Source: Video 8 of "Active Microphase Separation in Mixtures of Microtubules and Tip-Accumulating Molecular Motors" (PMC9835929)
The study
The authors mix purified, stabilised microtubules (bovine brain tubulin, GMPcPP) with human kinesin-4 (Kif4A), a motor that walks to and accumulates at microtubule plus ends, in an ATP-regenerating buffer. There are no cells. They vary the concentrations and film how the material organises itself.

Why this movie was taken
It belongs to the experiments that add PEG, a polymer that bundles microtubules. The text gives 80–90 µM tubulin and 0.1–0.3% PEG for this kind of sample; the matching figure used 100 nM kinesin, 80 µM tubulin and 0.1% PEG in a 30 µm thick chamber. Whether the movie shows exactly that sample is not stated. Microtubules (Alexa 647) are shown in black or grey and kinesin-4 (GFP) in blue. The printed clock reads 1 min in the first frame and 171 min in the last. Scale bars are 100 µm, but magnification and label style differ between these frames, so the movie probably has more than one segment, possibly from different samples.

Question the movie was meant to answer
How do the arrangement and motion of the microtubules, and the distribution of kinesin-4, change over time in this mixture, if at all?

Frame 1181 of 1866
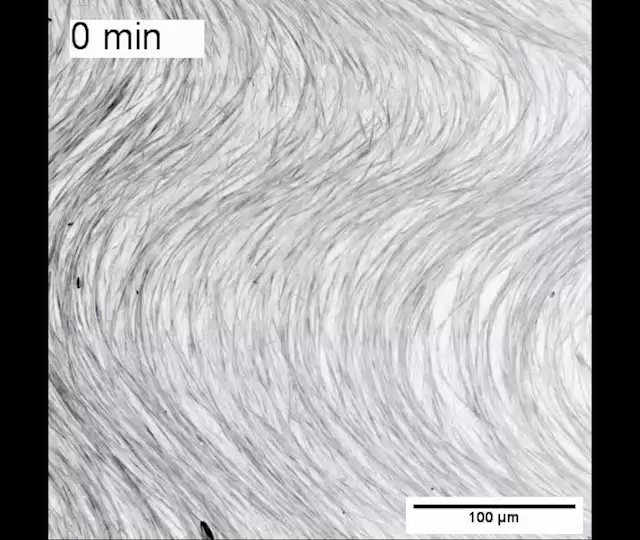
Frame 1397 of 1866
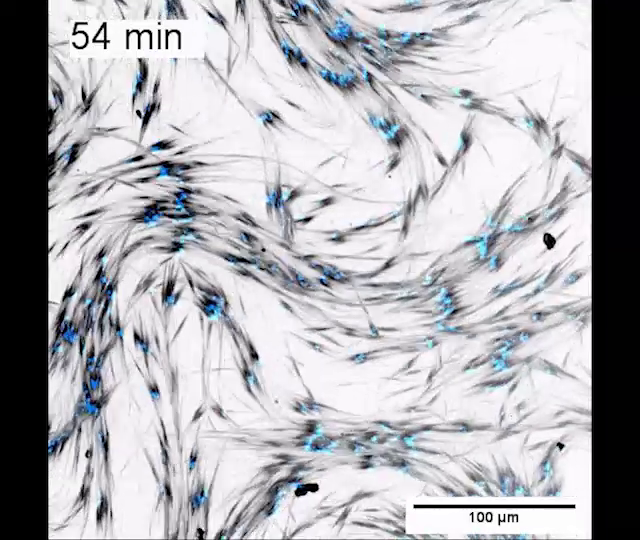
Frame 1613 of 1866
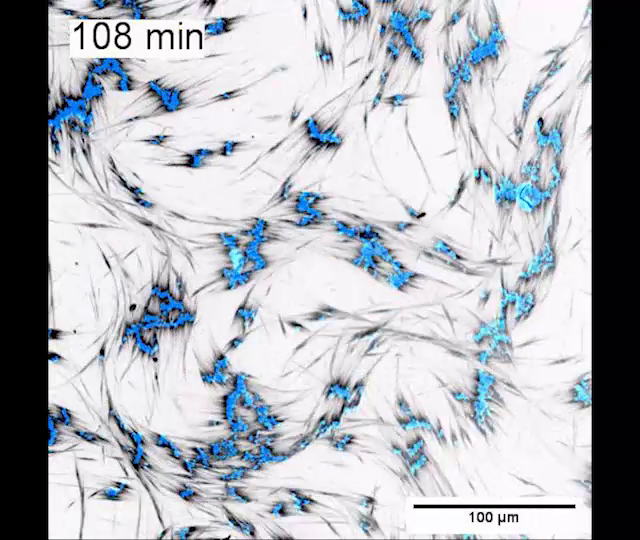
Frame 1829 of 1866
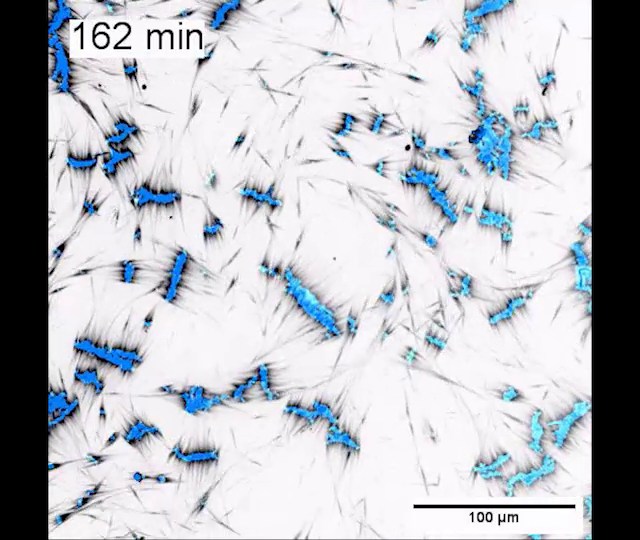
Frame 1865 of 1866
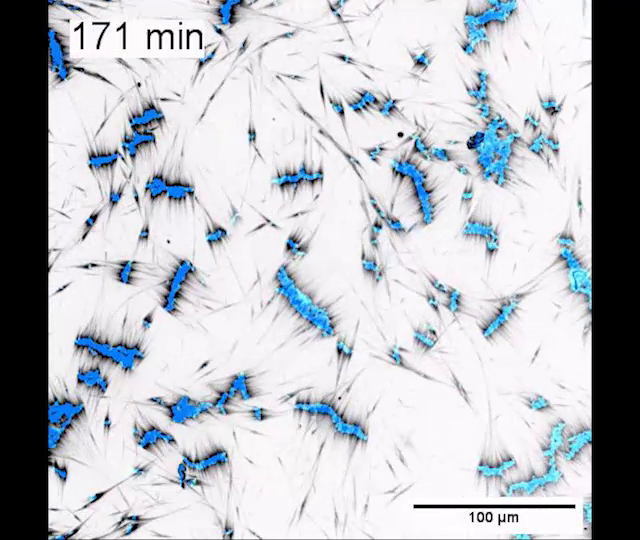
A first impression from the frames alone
The connected backbone seems to switch from filament-parallel tracts to motor ribbons with filaments standing across them. At 11-60 min the continuous structures are tracts whose microtubules run along the tract. By 85-109 min, and clearly at 134 min, several of the longest continuous structures are kinesin-4 ribbons, and their microtubules stick out roughly perpendicular to the ribbon. So the material may stay connected through two different kinds of link in sequence: first bundle overlap, then lateral plus-end linkage. The second kind then parts at thin necks. Loss of flow need not mean simple loss of connection; the connected structure may have changed into one that cannot extend along its own axis. The rotation of the backbone relative to the filaments is seen; the mechanical meaning is inference.

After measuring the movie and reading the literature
Filament streams turn into motor sheets with bristles
In one filmed field of microtubules and a tip-gathering motor, flowing filament streams gradually give way to short motor-rich bars with filaments standing across them as motion dies down, but most of the long chains in between are mixed and not a new crosswise backbone.

What could not be tested comes first. This is one field of one sample. Filament polarity, an ATP control, laser cuts, 3D connectivity and a repeat are absent, and parting at necks was not scored. All calls are spent.

Early in the second mixture, microtubules form curved flowing tracts with filaments along the tract (9-12° before 60 min). Kinesin-4 appears as specks, then clusters, and finally bars with filaments standing out on both sides. In the overlays, elongated motor objects lying more than 60° from their filaments number 6 of 25 at 60 min and 25 of 33 at 162 min. The median angle rises from about 40° before 97 min, at or slightly below the shuffled 46°, to 76° at 159-172 min, under 6 of 6 parameter settings. The end state described by the first reader is real.

The backbone switch is not supported as described. Among long chains (60 µm or more), 1 of 11 is transverse at 85-108 min and 3 of 16 at 113-146 min; most are mixed, 6 of 11 and 11 of 16. The cited 108 min chain is filament-parallel on balance (24°), and the 134-146 min chain joins a mixed block to a parallel arch. On the reader's side, a 99 µm chain at 113 min is transverse (75°), and after 146 min long chains have about half of their filament pixels transverse. Against it, the dense structure as a whole stays at 31-34° after 134 min, although that measure underrates ribbons.

On mechanics, the largest filament patch breaks up at 42-49 min at two of three thresholds, with speed near 6 µm/min to 80 min; speed falls at 119 min and motor objects turn at 127 min. So disconnection alone may not explain the slowdown. But the third threshold shows a gradual loss continuing through the slowdown, and the fraction of transverse objects has a later midpoint (136 min). That plus-end capture ends extension is untested.

The source paper already reports kinesin segments, slowing, and bilayers with a central kinesin line. Fig. 8c appears to show this field, under other stated concentrations. Fig. 9 and the Supplemental Material were not seen. The nearest other paper opened, PMC9958361, treats side links against end links with another motor.

Four other movies cannot test it, and the first segment of this movie shows lozenges without long ribbons. This is a known transition with a modest timing detail, seen once.

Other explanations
The rivals are not mutually exclusive, so the figures do not sum to one.

1. Distinct second backbone, bundle overlap first and lateral motor ribbons second. FOR: 3 of 16 long chains at 113-146 min are transverse, long chains after 146 min have 53-55% transverse pixels, and the longest bridged motor chain peaks at about 200 µm near 126 min. AGAINST: that chain is mixed (50°) and holds 0.24 of bridged motor area; extents are about 80 µm in a 338 µm field at 133-147 min; 11 of 16 chains are mixed; both cited chains are largely not transverse. Probability 0.15.

2. Simple loss of connection stops flow. FOR: the filament patch fragments, and continues to fall to about 0.1 as speed falls. AGAINST: the largest patch is below 0.2 of filament area by 60-80 min at 2 of 3 thresholds, with speed still 6.1 µm/min. At the loosest threshold it is 0.36 at 60-100 min and falls to 0.1-0.2 after 100 min, alongside the slowdown, which favours this rival. Probability 0.25.

3. ATP or motor depletion slows flow while bilayers ripen. FOR: nothing in the movie controls for it. AGAINST: ribbons still rearrange late. Probability 0.25.

4. Dark-halo artefact. A halo gradient biases toward parallel, not transverse. The synthetic test recovered 0, 45 and 90° within 3° for the first version of the code; the final log-intensity version was checked by overlay and parameter changes only. Probability 0.05 for the late trend.

5. The transverse relation exists from early on and only its share grows. FOR: transverse objects rise from 5.5 to 23.5 per frame between 48-72 and 146-172 min, parallel ones fall from 7.3 to 1.6. Compatible with the best explanation. Probability 0.6.

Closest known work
Nearest, opened in passages: PMC9835929 (the source). Same: extensile gel turning into bilayers with slowing dynamics. Left as new: the measured angle curve, the finding that most long intermediate chains are mixed, and the order of fragmentation before slowdown, in one field.

PMC9958361 (opened in passages): bundling attraction favours extensile nematic networks over asters, and bundles polarity-sort if they do not fuse and remix. Same competition of side links and end links; different motor (KIF11), no bilayers in the passages read, states compared across conditions.

Abstracts only, not opened: PMC6616649 (opening failed at the call limit), PRC1 and KIF4A midzone bundles with central overlaps; PMC6200392, Kif4A and PRC1 end-tags stall sliding when they collide; PMC6198040, polar versus nematic networks with KIF11 or HSET; PMC11268426, kinesin-14 bundles under depletion with extensile dynamics.

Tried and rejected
Measurements that went against the reading or failed:
- Local tangent of the motor mask: flat at about 30-40° throughout. Rejected because it misses late transverse ribbons visible by eye and in a check, but it is a contrary result.
- Dense structure (filaments plus motor) against filaments: 20° at 85-109 min with 68% <30°; only 31-34° after 134 min, with 22-25% >60° and 46-49% <30°. It shares the halo weakness, yet gives no sign of a transverse backbone.
- Largest patch at the loosest threshold: gradual fall, midpoint 11-68 min, no clean break.
- Fraction above 60° has midpoint 136 min (126-165), barely overlapping the speed interval (113-127), so the coincidence of turn and slowdown is loose.
- Speed is a 1 min displacement in windows capped at 12.5 µm/min; it mixes sliding with bulk flow. Synthetic shifts of 0-13 px were recovered to within 5%.
- First object-axis version: same direction, weaker (57-65° late). First chain run returned nothing; rerun as a check.
- Tract width versus ribbon length: threshold-dependent widths (95th percentile 33-74 µm) against transverse ribbon p95 of about 52 µm; undecided.
- Not tested: bleaching, saturation of the blue overlay, parting at necks.

